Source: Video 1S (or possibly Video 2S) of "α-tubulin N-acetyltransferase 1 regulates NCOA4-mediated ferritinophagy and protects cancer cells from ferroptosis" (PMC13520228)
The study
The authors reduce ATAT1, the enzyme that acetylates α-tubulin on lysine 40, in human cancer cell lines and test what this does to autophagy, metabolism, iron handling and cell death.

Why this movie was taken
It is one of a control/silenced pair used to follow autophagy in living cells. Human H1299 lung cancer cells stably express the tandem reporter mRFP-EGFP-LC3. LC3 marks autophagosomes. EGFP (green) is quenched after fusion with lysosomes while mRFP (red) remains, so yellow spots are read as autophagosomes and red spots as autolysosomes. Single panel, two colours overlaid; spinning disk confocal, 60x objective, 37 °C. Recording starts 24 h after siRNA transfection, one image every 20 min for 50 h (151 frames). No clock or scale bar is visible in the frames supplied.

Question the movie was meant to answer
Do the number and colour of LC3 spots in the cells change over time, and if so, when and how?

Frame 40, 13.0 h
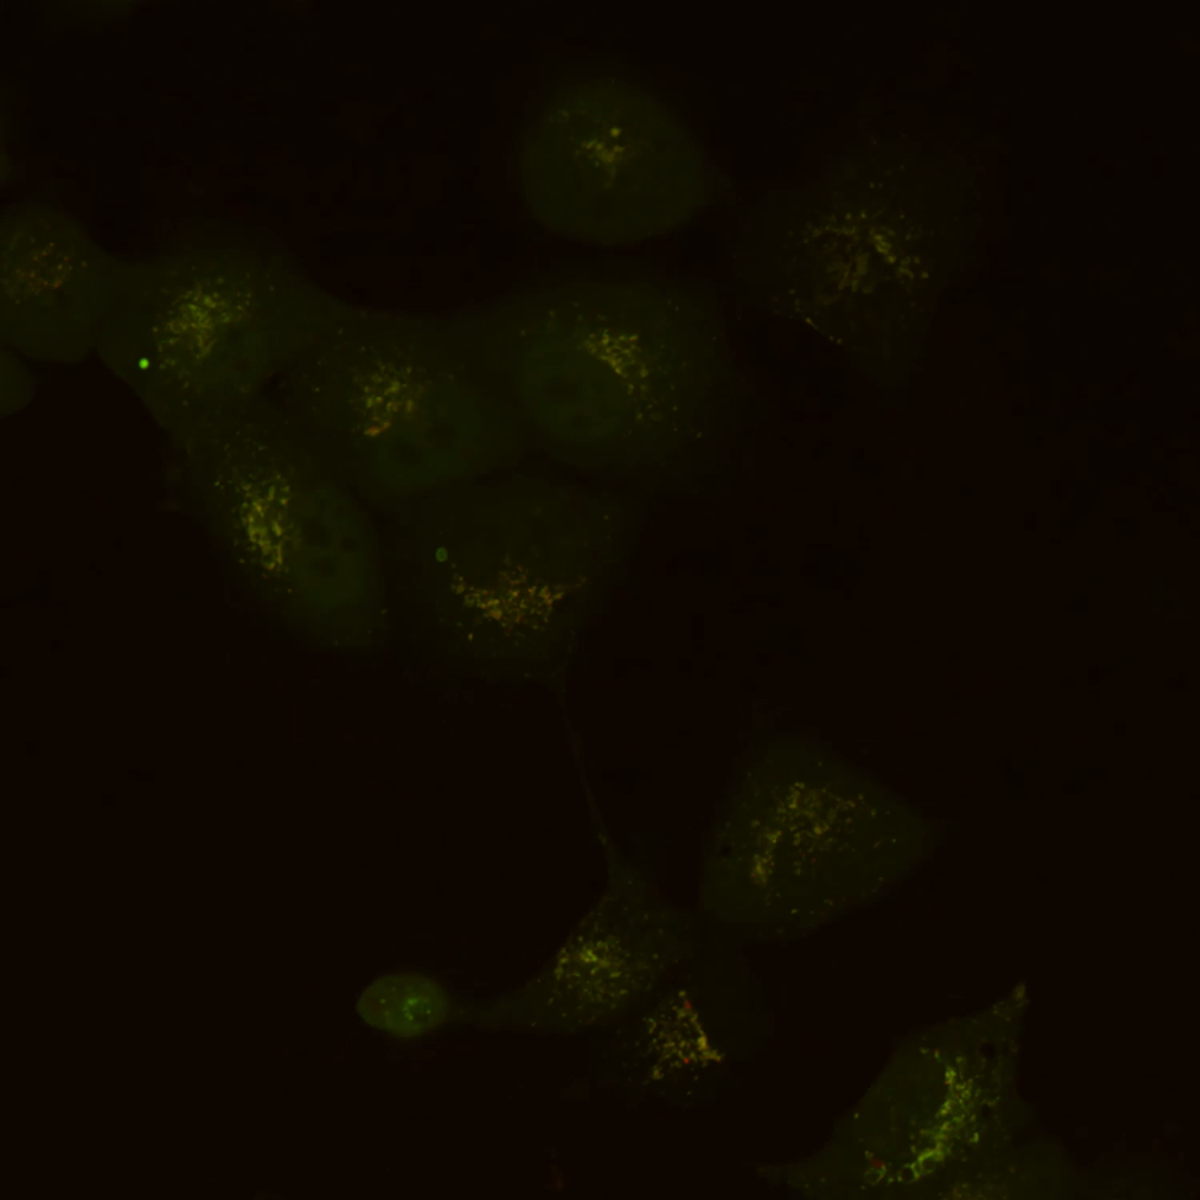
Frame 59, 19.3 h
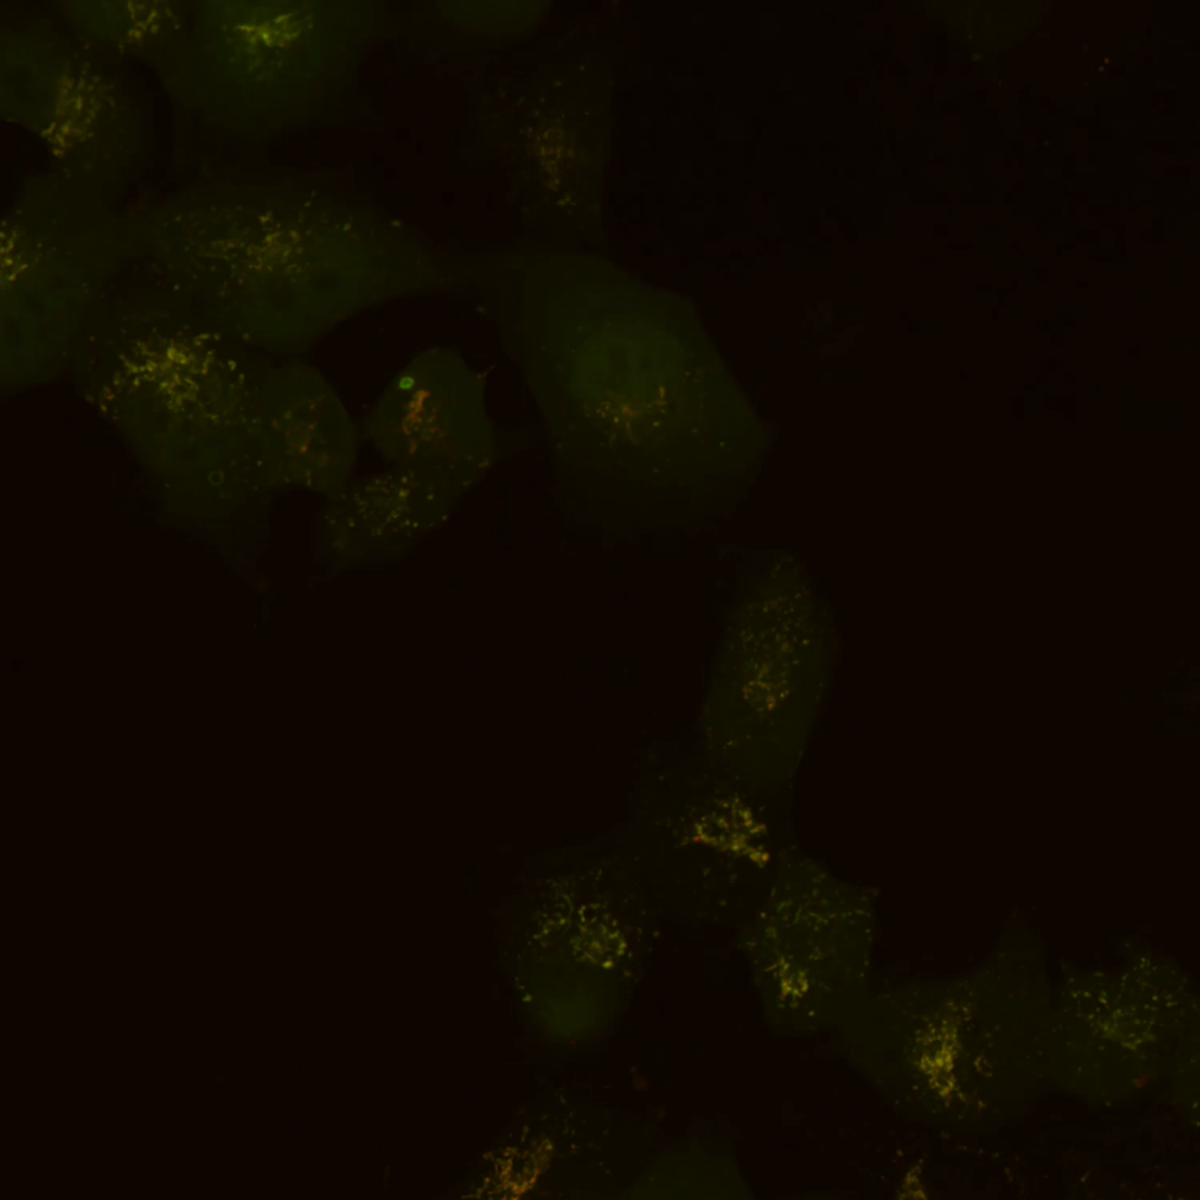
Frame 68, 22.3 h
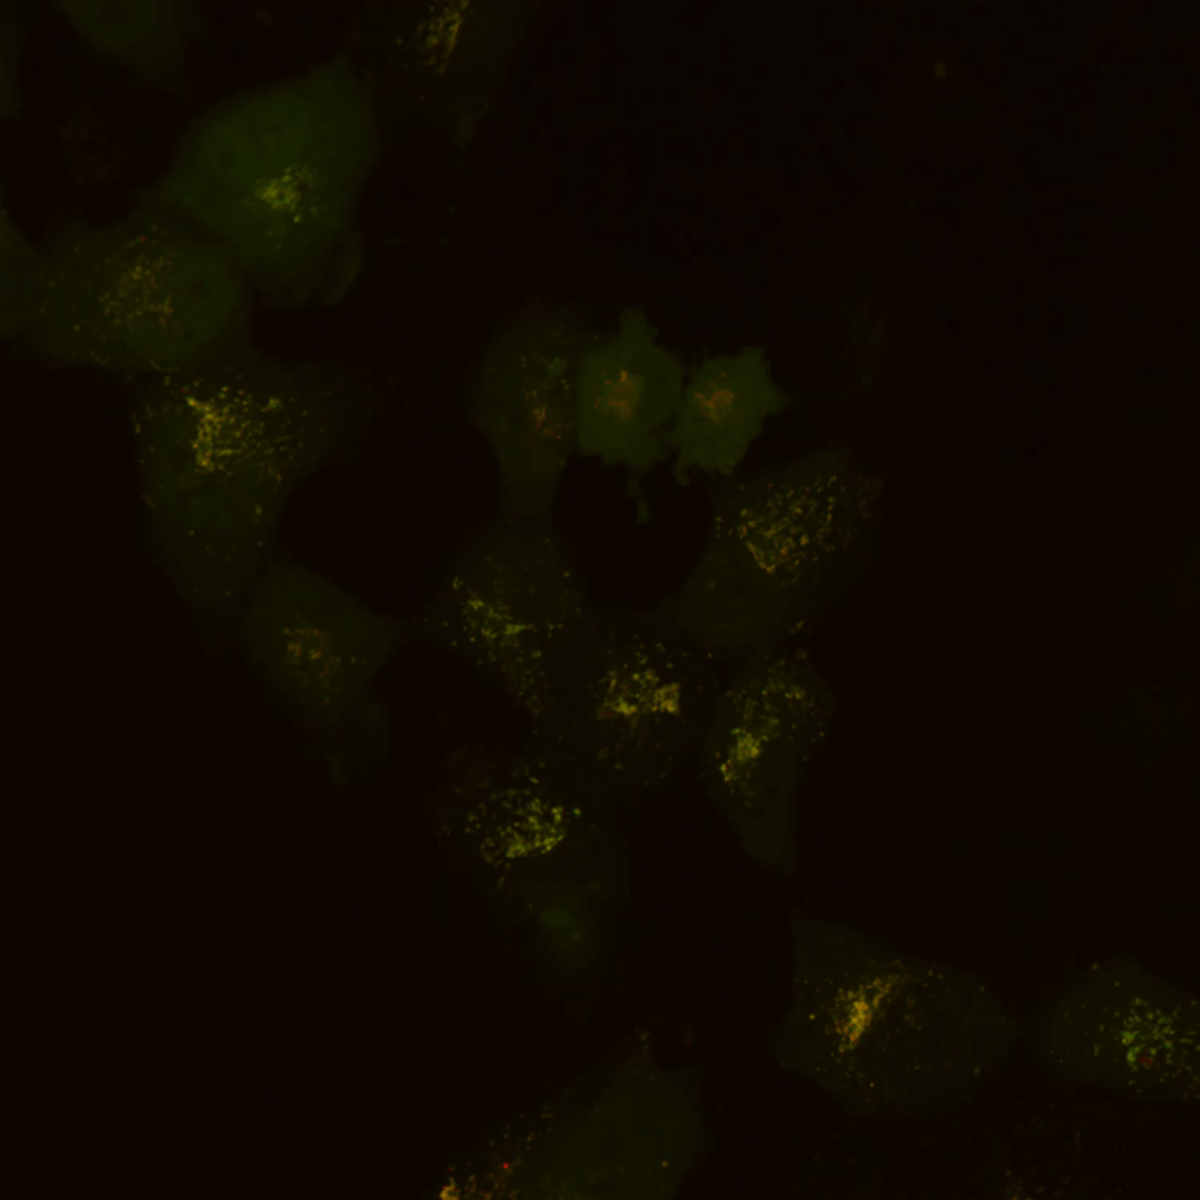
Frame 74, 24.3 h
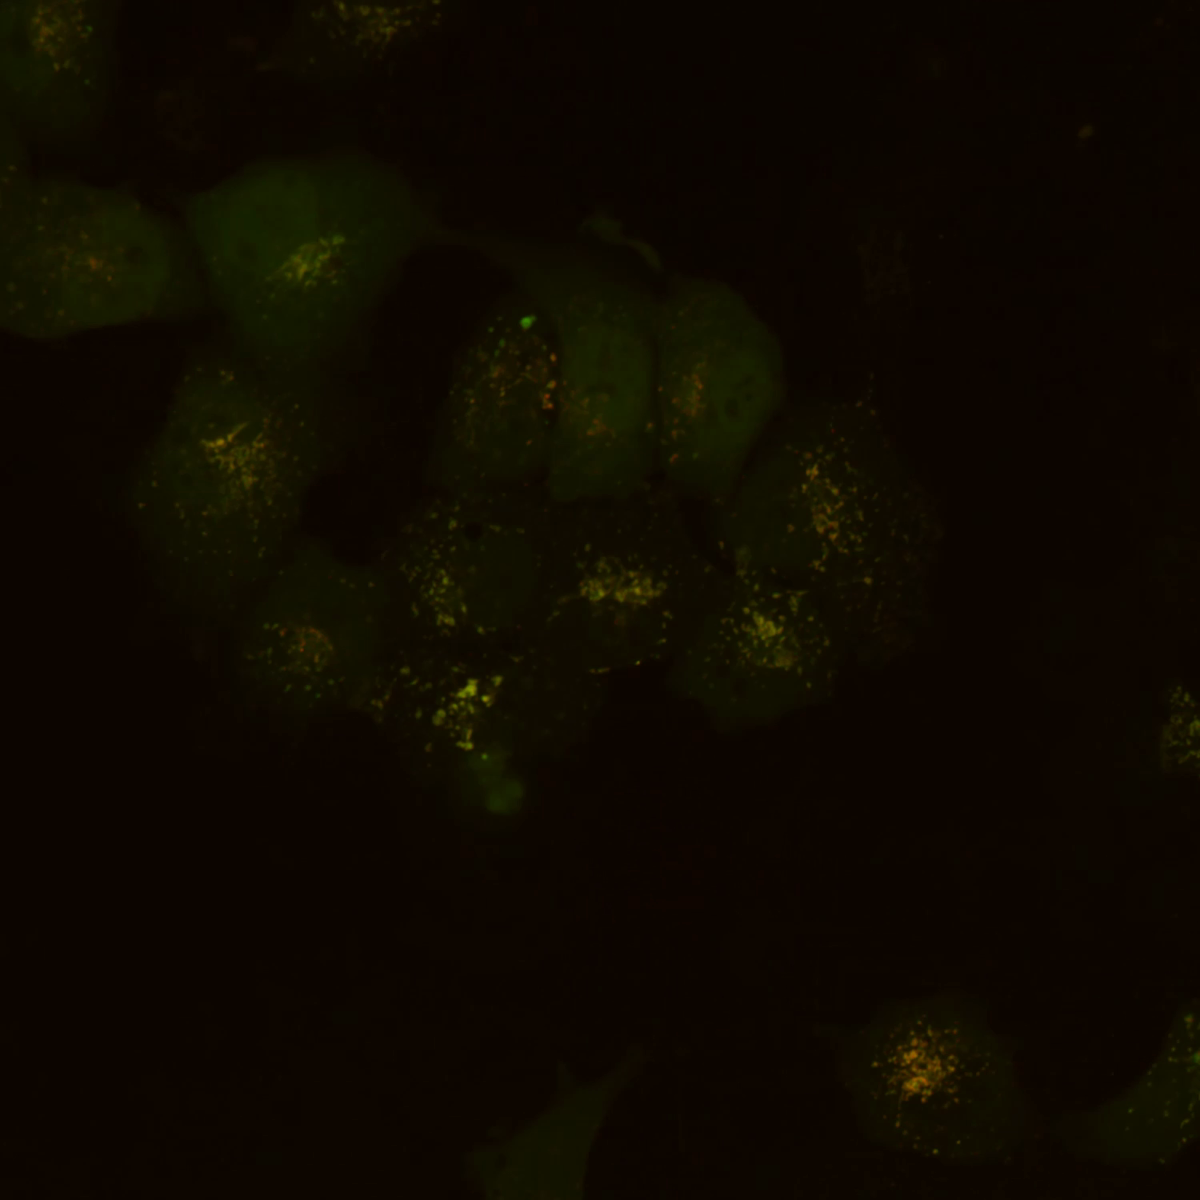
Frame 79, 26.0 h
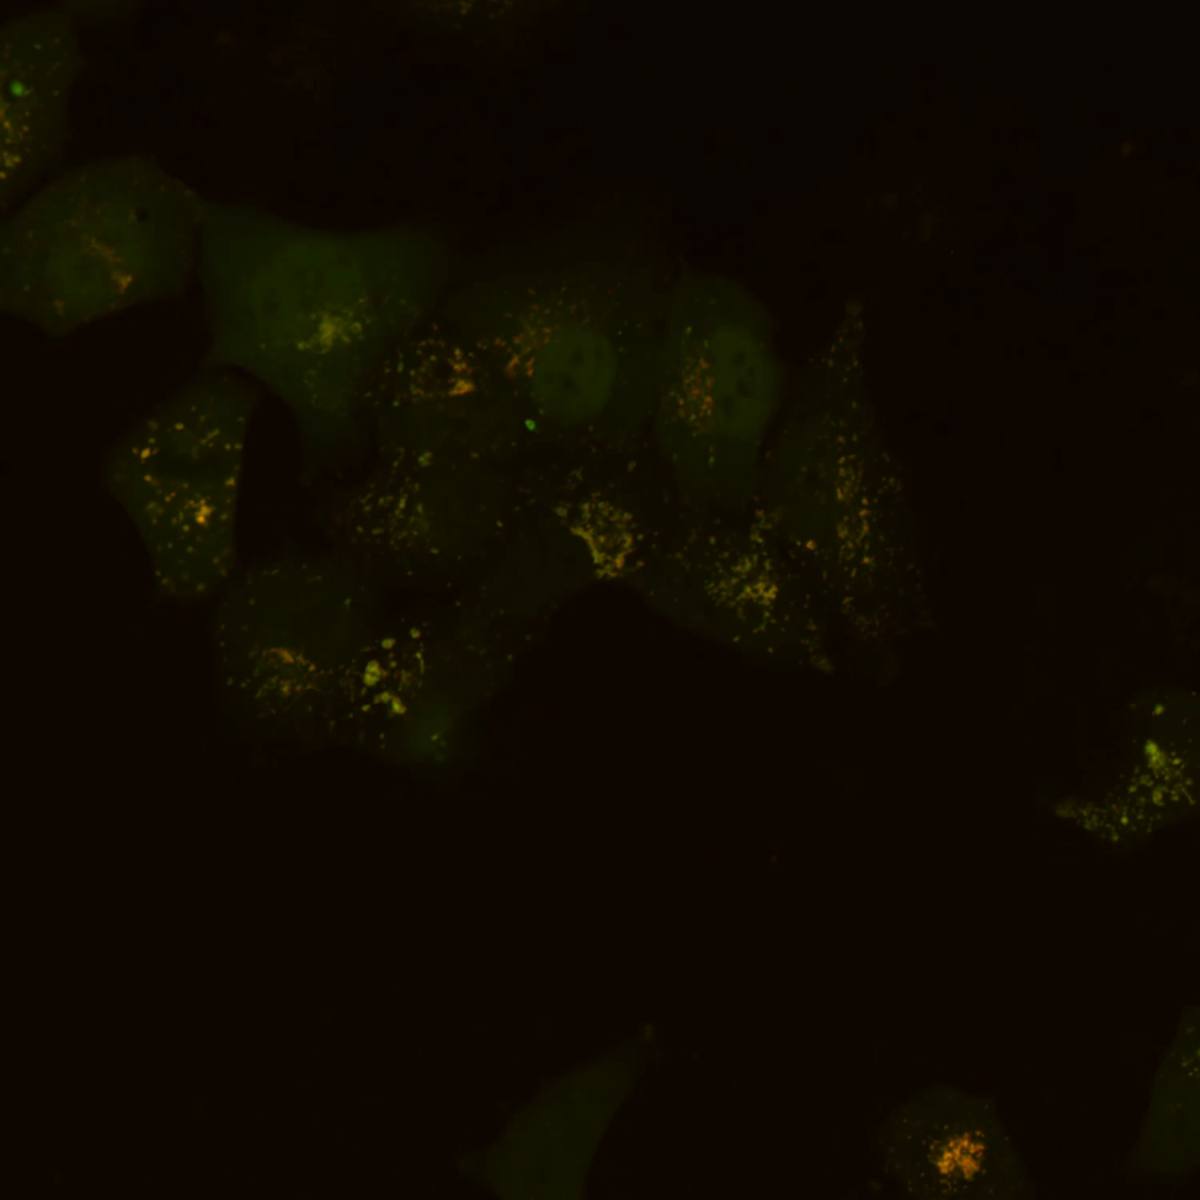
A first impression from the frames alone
One EGFP-rich ring persists for many hours, is inherited by a single daughter, and loses EGFP late: a possible midbody remnant. Seen: a small EGFP-rich, at times ring-shaped body is present from about 13 h, often at the cell edge (15.7-17 h). It goes to one daughter at 19.3 h, stays EGFP-rich among mRFP-rich spots to about 27 h, then turns dual-signal at 28-30 h and merges visually into an mRFP-rich cluster. Known: autophagosomes usually mature far faster. Midbody remnants are single ring-like structures that can persist, sit at the cell surface, pass to one cell and be degraded by LC3-dependent routes. The midbody is also rich in acetylated tubulin, the ATAT1 product. Inference: the ring may be an old midbody remnant that is LC3-decorated and only later delivered to an acidic lysosome. An aggregate or damaged compartment remains possible, and the birth of the ring was not seen.

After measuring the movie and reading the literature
Two long-lived LC3 bodies abruptly gain red
In one movie of lung cancer cells, 2 of 5 followed large green-looking LC3 bodies suddenly turned yellow or orange mainly because red signal was added; one of the two had lasted about 15 hours and gone to a single daughter cell, and nothing ties either body to a midbody.

No marker in these movies identifies a midbody, an aggregate or a lysosome, so what follows concerns colour, time and position. The identity of the bodies is inference.

LC3 marks autophagosomes. On the tandem tag, green should fade and red remain after lysosome fusion. The first reader noticed one green ring that outlives ordinary autophagosomes and proposed a midbody remnant.

The body is real. It is absent at frame 39 and present at frame 40 (13.0 h), about 12 pixels wide, at the edge of one cell. It is sometimes a ring, mostly a filled spot. The cell divides at frames 55-59 and the body ends in one daughter, with none seen in the sister. This is one division. Links are weak at frames 56 and 65-68. Cytosol has a green/red ratio near 2.0, so the body's 2.8 mostly means that the tag is unquenched.

The ending differs from the description. The ratio falls from 3.1 to 1.1 between frames 84 and 87. Comparing the periods before and after, green falls by a quarter and red doubles, while an orange-green chain touches the body. A second body, in another cell, changes between frames 137 and 138: red rises about six-fold and green is almost unchanged. Neighbouring puncta do not brighten in red at either moment, so focus or display does not explain it. Three other large green bodies in this movie, and one followed in the other movie, never switch while visible. The count is therefore 2 of 5 here and 0 of 1 there.

Fusion with autolysosomes already carrying mRFP is the simplest reading, but it is untested, and acidification is not shown. Two observations count against a one-way step: the first body was briefly yellow in mitosis and then green again, and an orange clump lay near the second body's later site before it appeared green.

The midbody reading is not supported. No division of the host is seen in the preceding 13 h, the sisters of two observed divisions have no such body between them, and another body grows from a dot. An old or engulfed remnant is not excluded.

The passages read in the source paper report only population puncta; its figures were not available. Long-lived p62/LC3 aggregates and one-daughter inheritance are published. The nearest paper shows abrupt delivery with green lost and red stable. Red gain with green mostly kept is what remains, in two bodies of a compressed 8-bit movie.

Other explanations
1. Midbody remnant (about 10%). For: plausible size, sometimes ring-like, at the cell edge, goes to one daughter. Against: no division of A's host seen in frames 1-40 (mostly every first or second frame); after two observed divisions (frames 56-64 and 66-81) no comparable green LC3 body lies between the new sisters. That tests only fresh midbodies: an old, external or engulfed remnant that gains LC3 late is not excluded.
2. LC3-coated phagosome, endosome or damaged lysosome, including engulfed debris, later fusing with lysosomes (about 20%). For: edge location, sudden appearance, ring in some frames. Against: no uptake seen, centre mostly filled.
3. Overlap or coating by red lysosomes without fusion (about 15%; likely for the mitotic phase at frames 57-58). For: that phase reverses, and a chain contacts A at the switch. Against for the final change: red peaks in the same core as green and stays to the end of each track (14 frames for A, 14 for E).
4. Several bodies in succession, or display artefact (about 5%). For: gaps at frames 56 and 65-68, compressed 8-bit data. Against: cytosol ratio is stable after frame 1; neighbouring puncta do not gain red at the switch.

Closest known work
Nearest for the switch: PMC6185936 (opened, passages). Same: a dual-tagged cluster changes colour abruptly on delivery to lysosomes. Differs: its clusters lose 70% of EGFP with mCherry stable; here red rises 2.1x and 5.9x with green down 25% and 6%, and the tag is on LC3, not the cargo. What is left as new: red gain without much green loss, 2 of 5 bodies.
PMC4712822 (opened, passages): p62-GFP aggregates after arsenite, LC3-containing, a few still present after 12 h; differs in being induced and without a tandem tag.
PMC1750924 (opened, passages): polyQ aggresome goes to one daughter in live cells; differs in using overexpressed polyQ, no LC3.
PMC7525647 (opened, passages): midbody remnants persist for hours in cancer cells and are cleared by autophagy.
PMC5087666 (opened, passages): in C. elegans, internalized midbodies gain LC3 and lose GFP by acidification within about 30 min, mCherry lasting longer; unlike the hours seen here. It notes that LC3 on midbodies in cultured cells is disputed.
PMC8732932 (opened, passages): neutral LAMP1-positive vesicles, consistent with delayed acidification after fusion.

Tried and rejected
Automatic linking split body A into short tracks, so I hand-seeded it. A first interpolated tracker misplaced it at frames 42, 44-45, 47, 79 and 85. A small green dot at frames 3-25 appeared to lie in a neighbouring cell, not in A's host. Midbody at two divisions: none seen. Focus or display drift as cause of red gain: rejected by neighbouring puncta. Generality: tested on B, C, D and one body in other2; none switched. E's earlier history, an orange clump at frames 118-120 and then a dim green patch, could not be tied to E; if it is the same object, E was orange before it was green, which would speak against a one-way maturation. In other2 the follower jumped to other objects after about frame 143, so later values are not used.

